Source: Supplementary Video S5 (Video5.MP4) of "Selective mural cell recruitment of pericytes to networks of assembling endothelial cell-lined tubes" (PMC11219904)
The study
The authors compare two human mural cell types, brain vascular pericytes and coronary artery smooth muscle cells, co-cultured with human endothelial cells in 3D collagen gels under serum-free defined conditions used to study vessel assembly.

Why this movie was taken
It belongs to a set (S5-S8) in which endothelial cells were primed with VEGF for 16 h before being mixed with mural cells in collagen. The medium contains FGF-2, SCF, IL-3, SDF-1α and insulin. Green is GFP in the mural cells, by file order most likely pericytes; the endothelial cells, probably from umbilical vein, carry no stated live label and appear in the grey transmitted-light image. Single panel, 10x objective, one image every 10 min; the text gives 0-72 h for the set. No clock or scale bar is visible in the first and last frames.

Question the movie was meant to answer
How do the endothelial cells and the green mural cells move, change shape and become positioned relative to each other over time?

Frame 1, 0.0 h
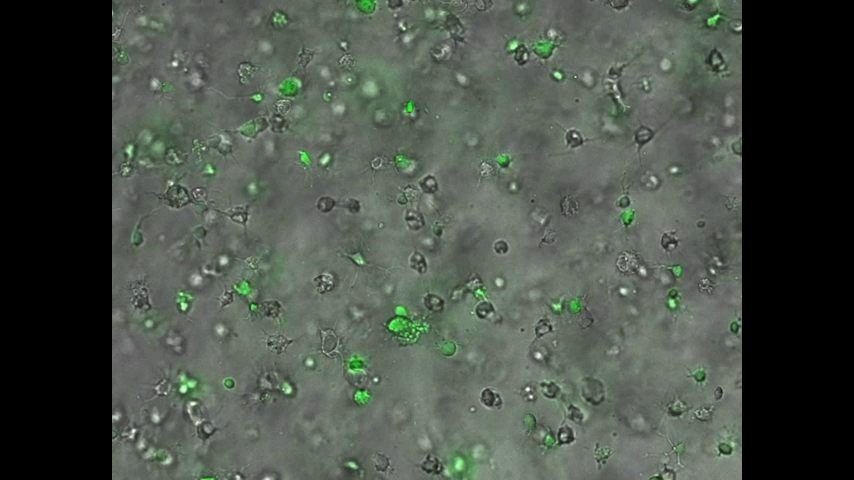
Two human cell types are starting to build a capillary network from scattered single cells. The unlabelled cells are mostly endothelial cells, primed with VEGF; the GFP cells are mural cells, most likely brain pericytes. In related 3D collagen cultures, endothelial cells use integrins, Rho GTPases such as Cdc42 and Rac1, and membrane-type matrix metalloproteinases to form vacuoles, fuse them into lumens and clear tunnels through the matrix. Endothelial PDGF-BB and other factors then recruit pericytes into those tunnels, where both cell types deposit basement membrane [PMC9441561]. FGF-2, SCF, IL-3, SDF-1α and insulin support the endothelial cells without serum, so the movie can show how tubes arise and when mural cells join them.

At this point there is no network. Most endothelial cells are still single and rounded, but many already extend fine spikes into the collagen, so adhesion and matrix probing have begun. A few have clear interiors that could be early vacuoles, and one pair is joined by a thin bridge, either a new contact or a recent division. The GFP cells are also dispersed; some remain round while others send out long, thin processes. Some lie against unlabelled cells, which may reflect chance seeding rather than recruitment. One bright GFP body has a ragged, fragmented edge; it may be blebbing after embedding, or dying.

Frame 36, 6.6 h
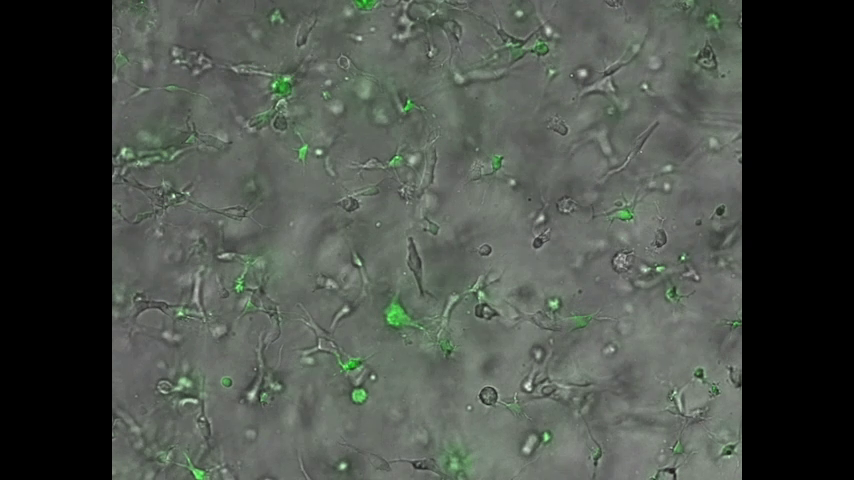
The endothelial cells have switched from probing the matrix to invading it and linking up. Little changed in the first 2 h; from about 3.4 h many rounded cells stretched into spindles and branched forms, and several now meet end to end in short cords. This fits integrin traction and Cdc42/Rac1-driven protrusion combined with local collagen digestion, probably hastened by VEGF priming. The contacts are not yet stable: a column of endothelial cells in mid-field joined into a nearly continuous strand by 5.5 h, but an hour later its lower cell was a separate spindle. Some smooth-sided segments could be early tubes, but no lumen is certain, and some cells remain round.

The GFP mural cells move less, mostly extending fine processes near their starting positions. Some touch endothelial strands, but often because endothelial cells grew toward them, so recruitment is not shown. The large fragmented GFP body drew together into one compact cell within about 2 h and then put out processes, so its fragments were probably blebs on a living cell.

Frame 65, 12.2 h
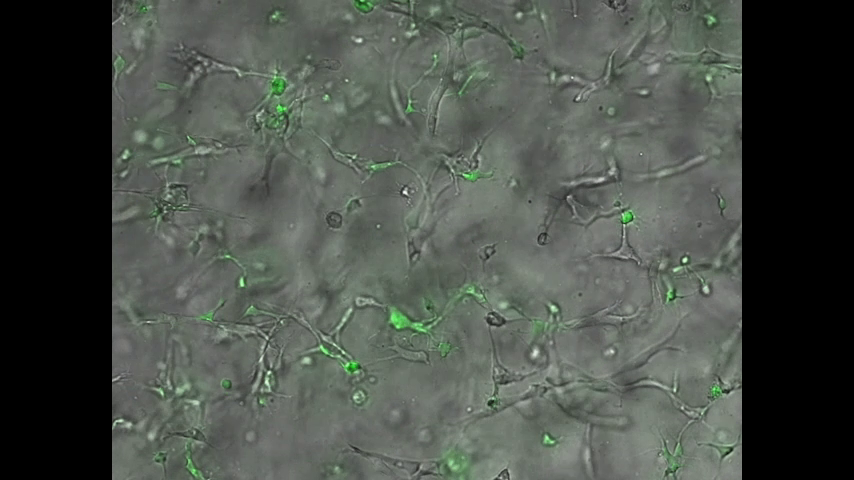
The endothelial cells are now turning short cords into a branched network, while mural cells begin to align with it. Endothelial strands in the lower half of the field lengthen and meet at branch points, and few round cells remain. Some broad, smooth-sided segments may be tubes, but lumens are still unproven. Links remain provisional: the separated mid-field spindle rejoined the strand above by about 9.5 h, reached down to the large GFP cell, then drew back by 12.2 h, probably by actomyosin contraction after losing its hold.

That GFP cell's body hardly moved. As the endothelial cell beside it shifted away, GFP processes filled much of the vacated path, becoming a continuous bridge by 12.2 h, perhaps with a second mural cell. They may be following a collagen tunnel, though a matrix fibre could also guide them. Other GFP cells have stretched along endothelial strands, so association is growing, mainly through elongation. One round GFP cell dimmed and became granular from about 10 h, probably dying.

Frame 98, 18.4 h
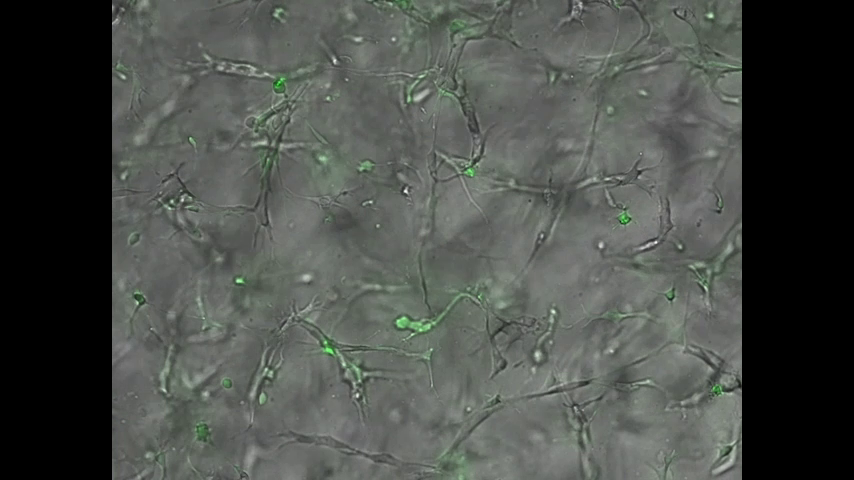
The endothelial cells are now remodelling the network as much as extending it, dropping some branches while joining neighbouring strands. Left of the large GFP cell, one strand lost its side branch by about 14 h and its neighbour withdrew a long arm by 16.3 h; the two strands then met at a shared apex. This fits weakly held protrusions retracting under actomyosin tension while cell-cell junctions hold others. The upper central and right-hand strands also drew together, nearly meeting at a GFP cell. Several segments are broader with two smooth edges, likely early tubes, though lumens remain unproven.

The mural cells can move along endothelial strands: on the right arm of that apex, the main GFP body shifted from near the tip to mid-strand after 16.3 h, although two GFP cells could have exchanged places. Contact is not always kept; another GFP cell stayed put while its endothelial neighbour left. The GFP bridge persists. Just above it, a small, weakly GFP-positive mural cell stretched upward from about 14 h into a long spindle with its foot at the bridge. Its signal has faded almost to background by 18.4 h, through thinning or focus, so it now resembles an endothelial process.

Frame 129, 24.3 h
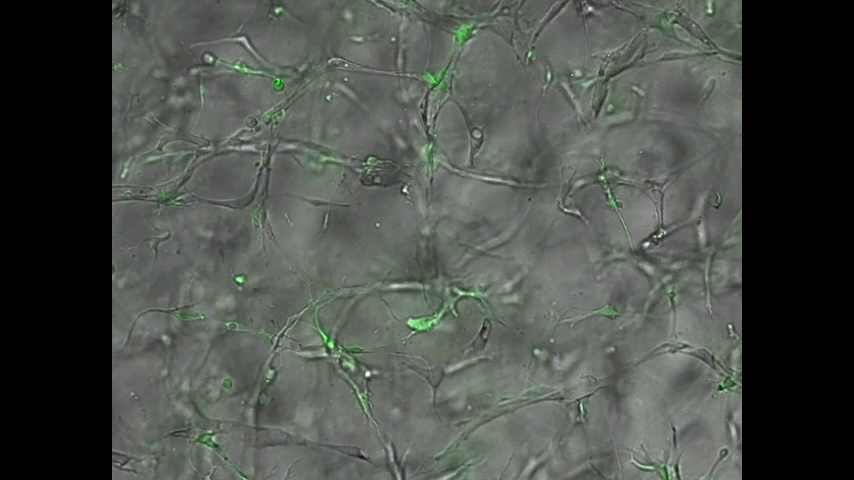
Endothelial cells are still testing connections, and even tube-like links fail. Right of centre, a strand with parallel walls and a clear core, probably an early tube, met a crossing diagonal strand. The diagonal dropped its lower arm by about 22.4 h, leaving a continuous horizontal path at 23.4 h. Within an hour that path had parted, the diagonal's remaining arm had pulled back upward, and the right-hand piece was bent. This speed suggests tension released by a failed junction or matrix hold, rather than slow migration.

Mural cells are now joining the strands more actively. Near that break, a compact GFP cell sent a beaded process to the strand from about 20 h, then stretched along it and shifted its body up to the strand by 24.3 h, keeping a long trailing process. This is the clearest sign yet of recruitment, perhaps by endothelial PDGF-BB, though contact guidance could suffice. GFP cells also spread down the upper central strand. An endothelial strand has arched over to the large GFP cell, so there the endothelium came to the mural cell.

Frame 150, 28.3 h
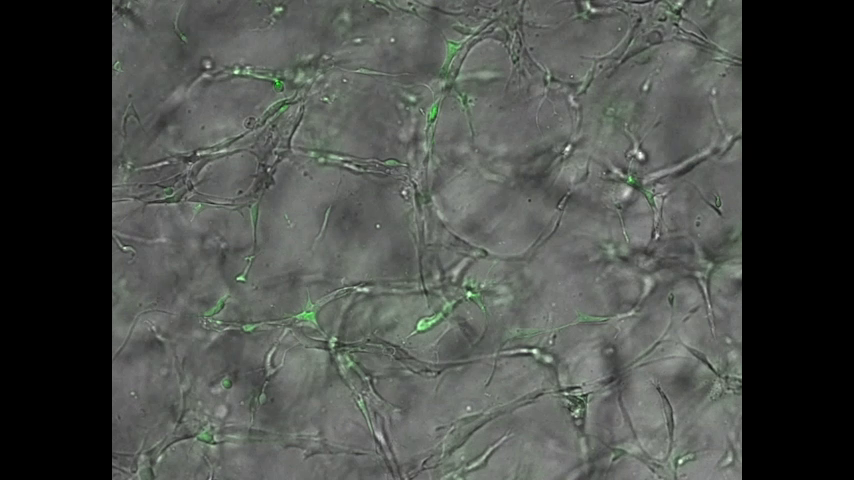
The endothelial cells are replacing failed links with new ones, so breakage here is part of network refinement. After the break right of centre, the left stump withdrew and the right-hand cell stayed alone until about 25.6 h. That cell then stretched into a spindle, while the central strand sent out a thin process by a lower route; they met by about 27.7 h, closing a large loop. Meanwhile the left-hand strand reached the central column as the column's older upper-left link thinned. Below, separate cells with clear interiors, possibly lumens, joined end to end and extended toward the lower-right strand. Junction stabilisation after contact is probable, but not visible.

The mural cells are mostly realigning along strands. A GFP body slid down the central strand, and the recruited GFP cell stayed on its strand after losing most of its trailing process, strengthening the case for lasting attachment. Other GFP cells join in chains with little clear endothelium, so mural cells may also bridge gaps. The large GFP cell's body remains nearly fixed.

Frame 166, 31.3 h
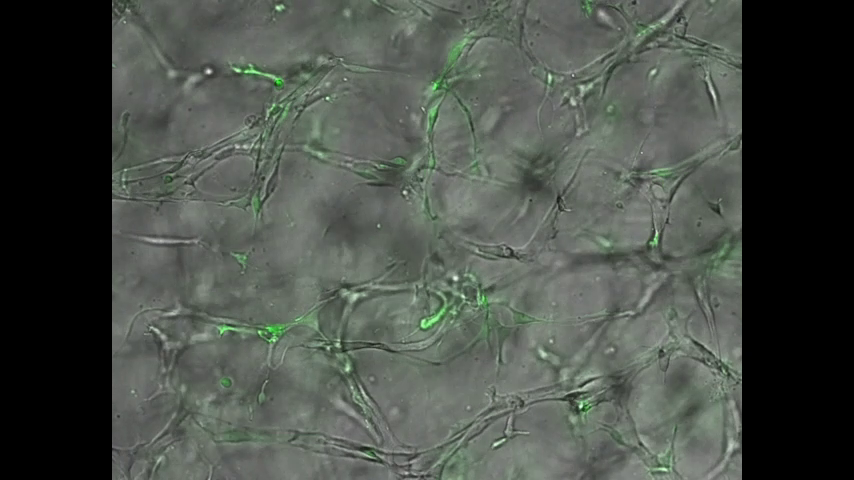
The mural cells are now moving along strands, while endothelial cells give up weak links and strengthen longer routes. On the lower-left strand, a GFP body at a branch point stretched after 28.9 h and slid to the next side branch by about 30.4 h. A neighbour that had stood off folded onto the strand and spread along it. Right of the large, nearly fixed GFP cell, another body moved back along its own process toward it. This fits adhesion-based crawling, with the rear following an extended front, and goes beyond alignment by elongation. By contrast, a GFP cell hanging below the left-hand loop lost its long tether and contracted.

The endothelial strand under the large GFP cell broke by 28.9 h, and its left part then curved up toward that cell. The lower central column has also disappeared from view by 31.3 h, by retraction or leaving focus. The lowest strands have joined into a broad, wide route, probably partly tubular, suggesting that sustained junctions and shared matrix tunnels favour a few paths.

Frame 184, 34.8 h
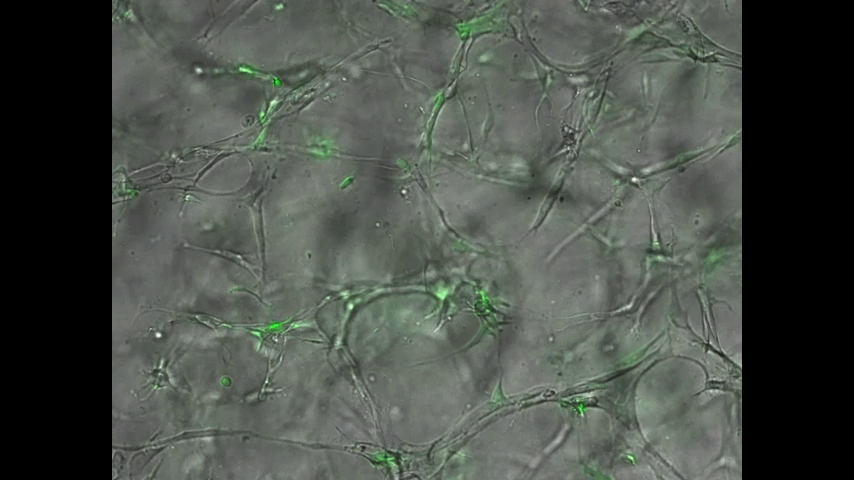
Mural cells are now joining the endothelial paths that last, while weaker links keep failing. The clearest case is a GFP cell that left the cluster around the large GFP cell, crept down from about 31.9 h and settled on the lower endothelial route by 34.8 h, trailing a thin thread. On the lowest left strand another GFP body travelled to the branch point, and the strand behind it is now thin and smooth. Upper-central GFP signal likewise gathered at a junction. Branch points may offer more PDGF-BB, matrix or adhesive surface, but none of these is visible here.

The loop closed at 27.7 h, which I took as a replacement link, has failed too: its lower join parted at about 33.2 h, leaving a blunt endothelial tip. Only a faint thread spanned the gap by about 34 h, and the tip then drew up and away. The bridge from the GFP cluster to the right-hand strand thinned and broke as both ends pulled back, fitting contraction against a weak junction. Meanwhile, an endothelial arm grew down from the left-hand loop toward the lower-left strand. The large GFP cell, long nearly fixed, lost its compact body and spread spiky processes near the arched strand.

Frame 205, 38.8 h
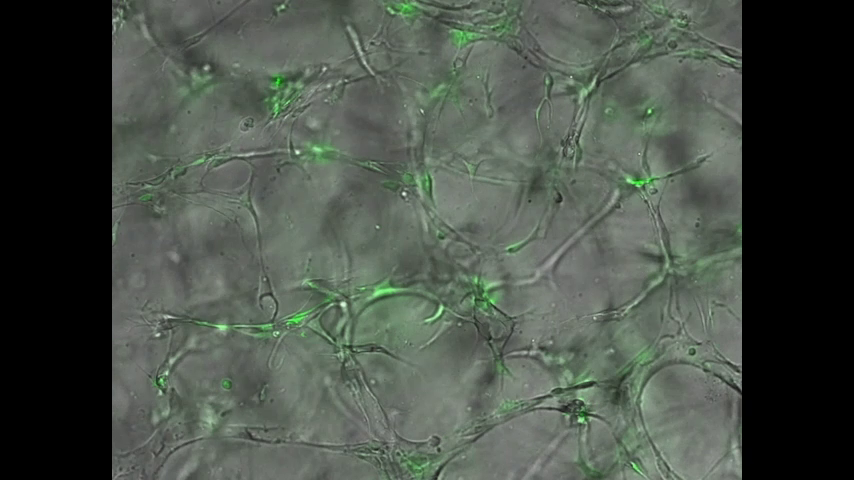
The mural cells are now finding their way onto endothelial strands even from open collagen, and travelling along them. An isolated, rod-shaped GFP cell below the upper-left strand moved toward it, touched it by about 35.6 h and stretched alongside. By 37.4 h its body still lies partway along the strand, but GFP cells now line that strand as far as its junction with the central column. This is further good evidence for recruitment, compatible with PDGF-BB attraction, though a matrix track could also guide it. Another GFP body slid down the central column past that junction. On the lower-left strand, the GFP compact at the branch point spread along the strand after 37.4 h, so branch points are not necessarily final resting places.

The endothelial cells are also securing some routes: the arm from the left-hand loop reached the lower-left strand by about 36 h, and the right-hand diagonal extended to the large GFP cell by 38.8 h. By contrast, the arched strand's right end parted from that GFP cluster and curled into a hook, probably under actomyosin tension. Lumens are still unconfirmed.

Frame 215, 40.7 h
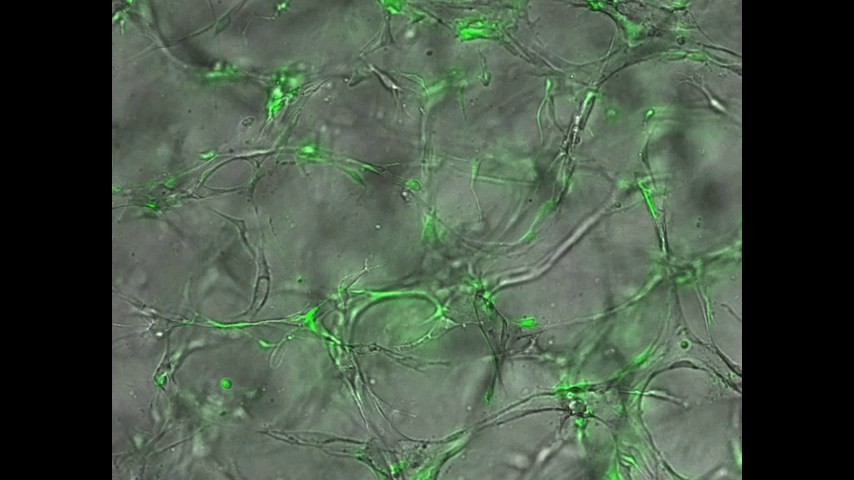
The endothelial cells are closing one loop while losing links elsewhere, and mural cells keep redistributing along the strands. After its end curled back, the arched strand sent fine, branched processes downward from about 39.7 h. By 40.7 h these nearly met an arm from the lower left junction, almost outlining a ring. The earlier hook was therefore not simple withdrawal: its tip regained protrusive activity, probably Rac1/Cdc42-driven, and again touches the GFP cluster. At the arch's left end, a forked outgrowth reaches up into open collagen.

A GFP cell stretched into a continuous sheath-like line along the arch. Others moved: one slid further down the central column to its lower branch, one gathered at the apex of the lower-left strand, and one left the right-hand junction to line the descending strand. These fit crawling on endothelium or in tunnels. The brighter GFP overall is imaging, since it rises and falls everywhere at once between successive images.

The lowest left strand withdrew its far end, and the arm I called secured has thinned where it meets the left-hand loop. The wide diagonal persists with two parallel walls, probably a tube.

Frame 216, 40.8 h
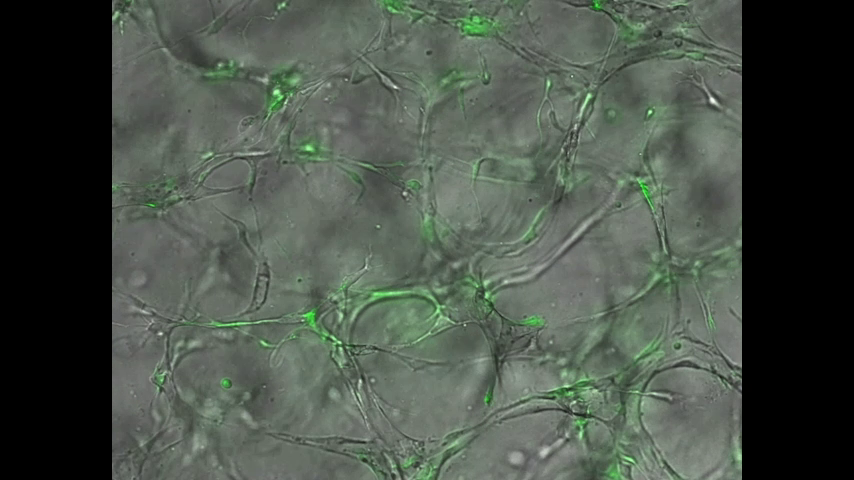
The network stays essentially in place over this single step between successive images, about 15 minutes if the recording spans 72 h, but local tension is still rearranging junctions. The endothelial arch and the arm from the lower left junction now look continuous, so the ring I called nearly outlined is probably closed, although a stable junction or lumen is not shown. Just beside it, the straight process running down from the GFP cluster is no longer visible along its upper part. Its lower part now bends smoothly into a side branch of the ring. Such a quick change fits a weak attachment releasing and the remaining link taking up the pull, rather than new growth, though a slight focus shift could exaggerate it.

The mural cells keep their positions; the one right of the cluster only lengthens slightly. GFP is again dimmer almost everywhere at once, which points to imaging rather than reporter loss. The wide diagonal remains intact.

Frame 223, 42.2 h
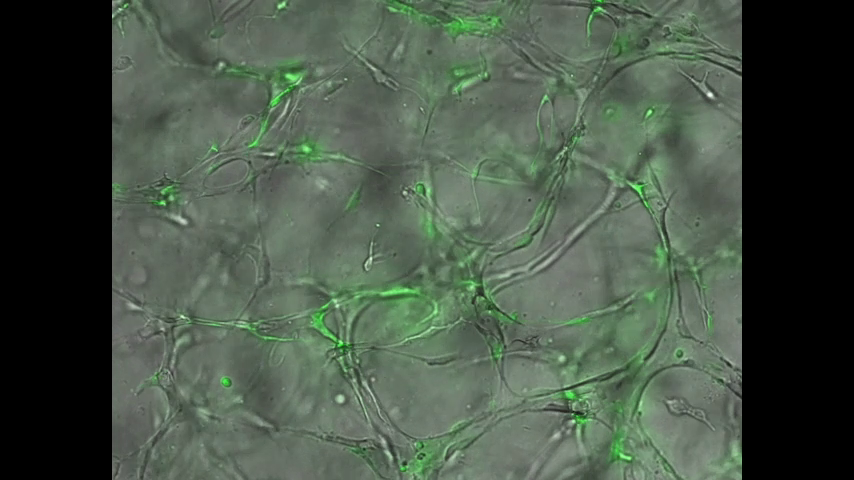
Mural cells are responding to separate endothelial links in opposite ways. Right of the GFP cluster, a GFP cell reached the tip of an endothelial strand by about 41.4 h, then shifted its main body onto it, leaving only a thin thread behind by 42.2 h. This fits crawling by front adhesion and rear contraction. The strand's far end, however, appears to have come away from the right-hand junction, so the mural cell has not yet secured the link.

Below the cluster, a GFP cell drew its hanging tip upward from 41.4 h and gathered on the endothelial strand. Fine endothelial processes meanwhile grew down beside it and met the lower route by about 42.2 h, so mural occupation is not needed to make this contact.

Single cells are also leaving the network. The forked outgrowth at the arch's left end pulled its rear free by about 41.4 h and is now a separate, essentially unlabelled cell in open collagen, led by its branched tip; it is probably endothelial. A process in the lower-right loop likewise became a separate cell, and the upper central column thinned. The right-hand strand now curves smoothly into the lower route. The ring and wide diagonal persist.

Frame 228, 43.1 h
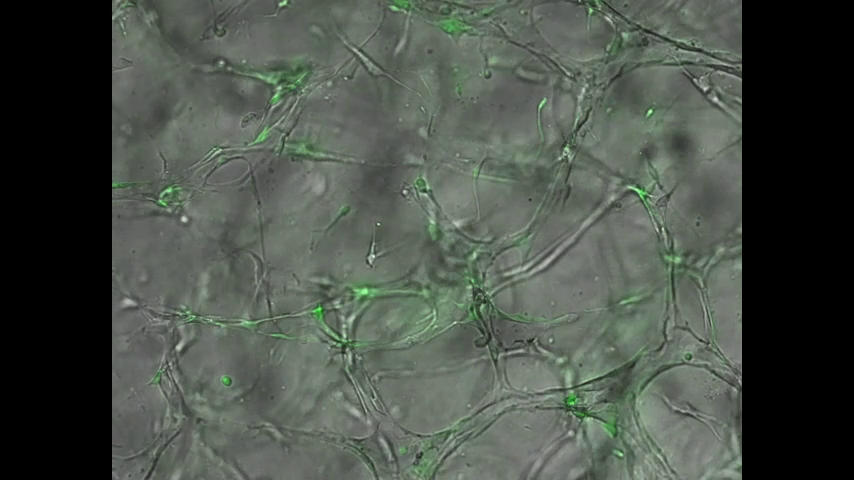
The endothelial cells are consolidating several short cross-links, while tension removes an exposed one. Below the GFP cluster, the fine processes that had just met the lower route are now a broader, forked base. A side arm from the same column reaches right toward the lower GFP cells, outlining another small loop. This fits protrusions becoming multicellular links, though junction maturation is not visible. By contrast, the strand lined by the mural cell right of the cluster has shortened to a blunt tip by 43.1 h. A second GFP cell had touched its far tip from about 42.4 h, on the side facing the right-hand junction, but let go and now trails a thread in the gap, so mural contact at both ends did not save the link. The separate cell in the lower-right loop has stretched into a spindle, probably searching for contact again.

The mural cells differ too. The GFP sheath along the arch shortened leftward after about 42.7 h, gathering into a compact body, so that coverage was temporary. In open collagen, an isolated GFP cell crept along its leading process, whose tip forked. Another GFP cell spans two right-hand strands. Overall GFP dimming is probably imaging.

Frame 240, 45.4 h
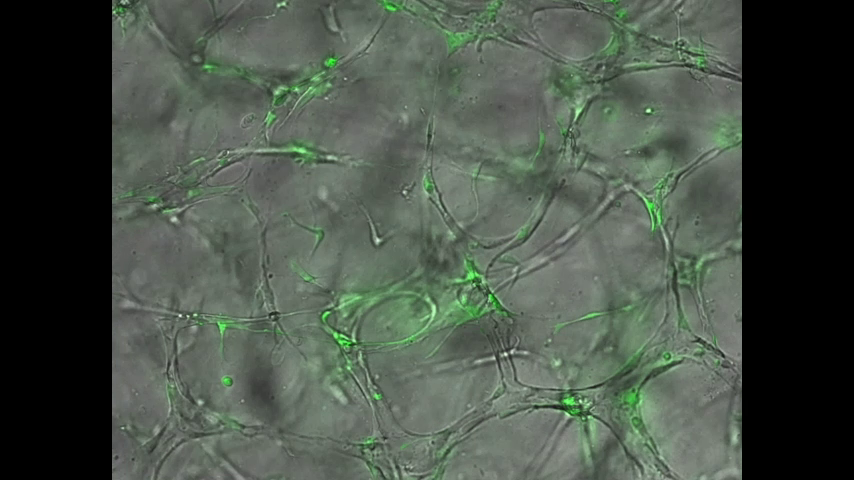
The endothelial cells are rejoining one failed route and firming up others, while mural cells show that attachment is reversible. The central strand's GFP-tipped upper end met the thin spindle above it by about 44.6 h, restoring the thinned upper column; its sides are now smooth, possibly tubular. The descending left arm has broadened and is again firmly seated on the lower-left strand. By contrast, the side arm below the GFP cluster has gone, so the small loop I outlined there did not last.

At the arch's left end, a GFP cell pulled away after about 43.9 h and crept into open collagen, trailing a thread. Any PDGF-BB attraction is therefore not strong enough to hold every mural cell. The isolated GFP cell grew a side arm from its process, then drew its body into the fork, probably choosing a new direction by front adhesion and rear contraction. Another GFP body climbed the column below the ring, so mural traffic runs both ways. The ring and diagonal persist.

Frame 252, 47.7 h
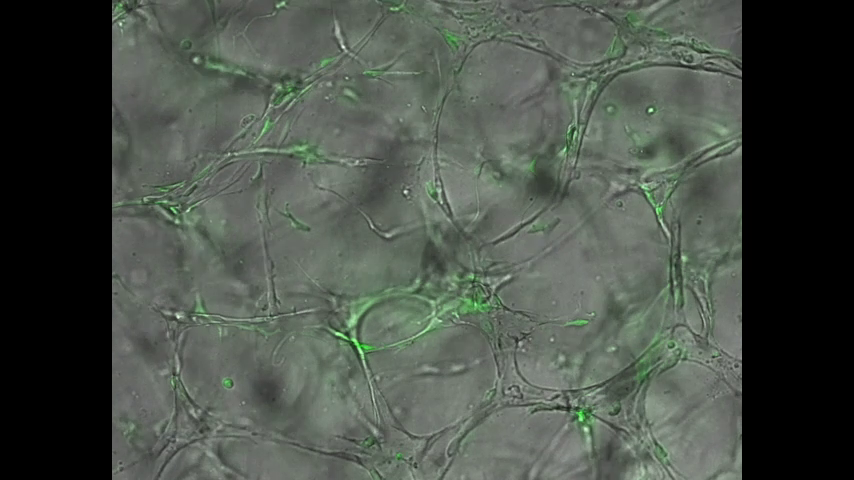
The endothelial cells are strengthening an upper loop while giving up a route that had looked mature. The restored central column has broadened and now curves smoothly into the upper network by about 47.3 h, probably reinforced by cells moving or spreading along it. By contrast, the wide diagonal narrows from about 46.5 h and is only a faint thread by 47.7 h. If it was a tube, it has collapsed or its cells have withdrawn; a focus shift may exaggerate this. Below the GFP cluster, two parallel edges have splayed, one ending in a spiky tip, so paired edges can be separate cells rather than tube walls.

In the gap to the right, a mural cell withdrew its long processes, became compact by 46.5 h, then stretched again. Its new process nearly meets endothelial sprouts advancing from the cluster, so contact is being sought from both sides. Above, another GFP cell has separated from its strand, again showing reversible attachment. The ring persists, still lined by GFP.

